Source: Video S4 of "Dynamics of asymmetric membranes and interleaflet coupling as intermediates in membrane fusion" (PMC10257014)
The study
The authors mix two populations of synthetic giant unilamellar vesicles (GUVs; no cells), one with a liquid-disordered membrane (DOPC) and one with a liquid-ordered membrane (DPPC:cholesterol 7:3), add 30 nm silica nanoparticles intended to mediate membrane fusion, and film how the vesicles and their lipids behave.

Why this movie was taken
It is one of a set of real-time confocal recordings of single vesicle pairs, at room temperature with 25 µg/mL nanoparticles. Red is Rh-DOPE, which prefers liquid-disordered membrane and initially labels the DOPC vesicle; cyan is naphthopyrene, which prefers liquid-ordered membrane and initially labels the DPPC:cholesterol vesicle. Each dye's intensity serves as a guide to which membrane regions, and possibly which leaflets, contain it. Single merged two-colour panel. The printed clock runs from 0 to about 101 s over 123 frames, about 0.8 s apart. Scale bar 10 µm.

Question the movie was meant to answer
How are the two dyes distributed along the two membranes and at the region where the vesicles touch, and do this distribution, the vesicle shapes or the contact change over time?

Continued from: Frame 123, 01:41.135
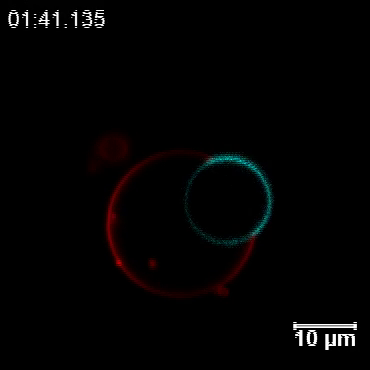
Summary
Two cell-free vesicles change from a doubled contact to an apparently single shared partition, with lipid exchange but without fully fusing. At 0 s the fluid DOPC membrane follows the stiffer ordered vesicle, with both dyes along the contact. At 9.1 s the Rh-DOPE layer opens abruptly at one edge, by about 3 µm within one frame, and the ordered vesicle jerks about 1 µm inward. Within 1–2 s Rh-DOPE enters the ordered free membrane beside that edge while naphthopyrene falls there. This zone reaches 6 µm by 22 s, stops near 6.5 µm, shrinks after about 55 s and is gone by 88 s.

The DOPC layer then draws back at roughly 0.1–0.2 µm/s, pausing between about 27 and 36 s, when the opened junction also slips about 1.4 µm outward and returns. By 101 s only a junction spot remains. Probably tension or line tension pulls the layer away while adhesion or nanoparticle bridges resist; the nanoparticles themselves are unseen.

The ordered vesicle meanwhile sinks into the DOPC contour. The centre separation falls from about 13 to 8.1 µm, mostly after 57 s, and the contact grows from a third to just over half of the ordered outline. Sinking slows by 101 s, as expected when junction tensions approach balance. The partition stays continuous, so the lumens have not merged, although small pores would be invisible.

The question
The movie largely answers it. Distribution and contact clearly change: Rh-DOPE covers the contact at 0 s, stops partway at 12.4, 35.6 and 57.2 s, and is absent from nearly all of it by 101 s. Naphthopyrene in the contact starts equal to the opposite side of the ordered vesicle, which has the same orientation; in the opened partition it drops to about a fifth. It never visibly enters the free DOPC wall. Both free membranes stay roughly round while the contact deepens.

On the ordered free membrane, Rh-DOPE at about half the DOPC-wall level and naphthopyrene at about a third share one border, as expected if a DOPC-derived outer leaflet replaced the ordered one. This supports hemifusion. Polarised excitation and bleed-through do not explain these drops. The partition's leaflets remain open: a simple diaphragm should carry Rh-DOPE in its DOPC leaflet and about half the naphthopyrene, and it shows less of both.

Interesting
1. The contact opens in under a second, then peels for over a minute. This could mean a rupture or stalk event followed by bridge-limited peeling. The two speeds are well supported, the mechanism is not. Varying nanoparticle dose and vesicle tension, with faster imaging and labelled particles, would test it.

2. The ordered outline shrinks by about 5% in radius within two frames of the opening and recovers by about 30 s. A 2 µm shift out of the optical section would explain it, as would real loss and regain of area. Later, sinking should enlarge the DOPC radius by about 0.4 µm; it grows about 0.3 µm, but mostly before the deep sinking, so lumen leakage is neither shown nor excluded. Lumen dyes and three-dimensional stacks would test both.

3. The Rh-DOPE zone on the ordered free membrane spreads, stops at a sharp border, brightens and then withdraws, with naphthopyrene returning behind it. A disordered outer-leaflet patch gathered in by line tension fits, with moderate confidence; an adhering DOPC strip does not explain the naphthopyrene loss. Photobleaching recovery and leaflet-selective quenching could test it.

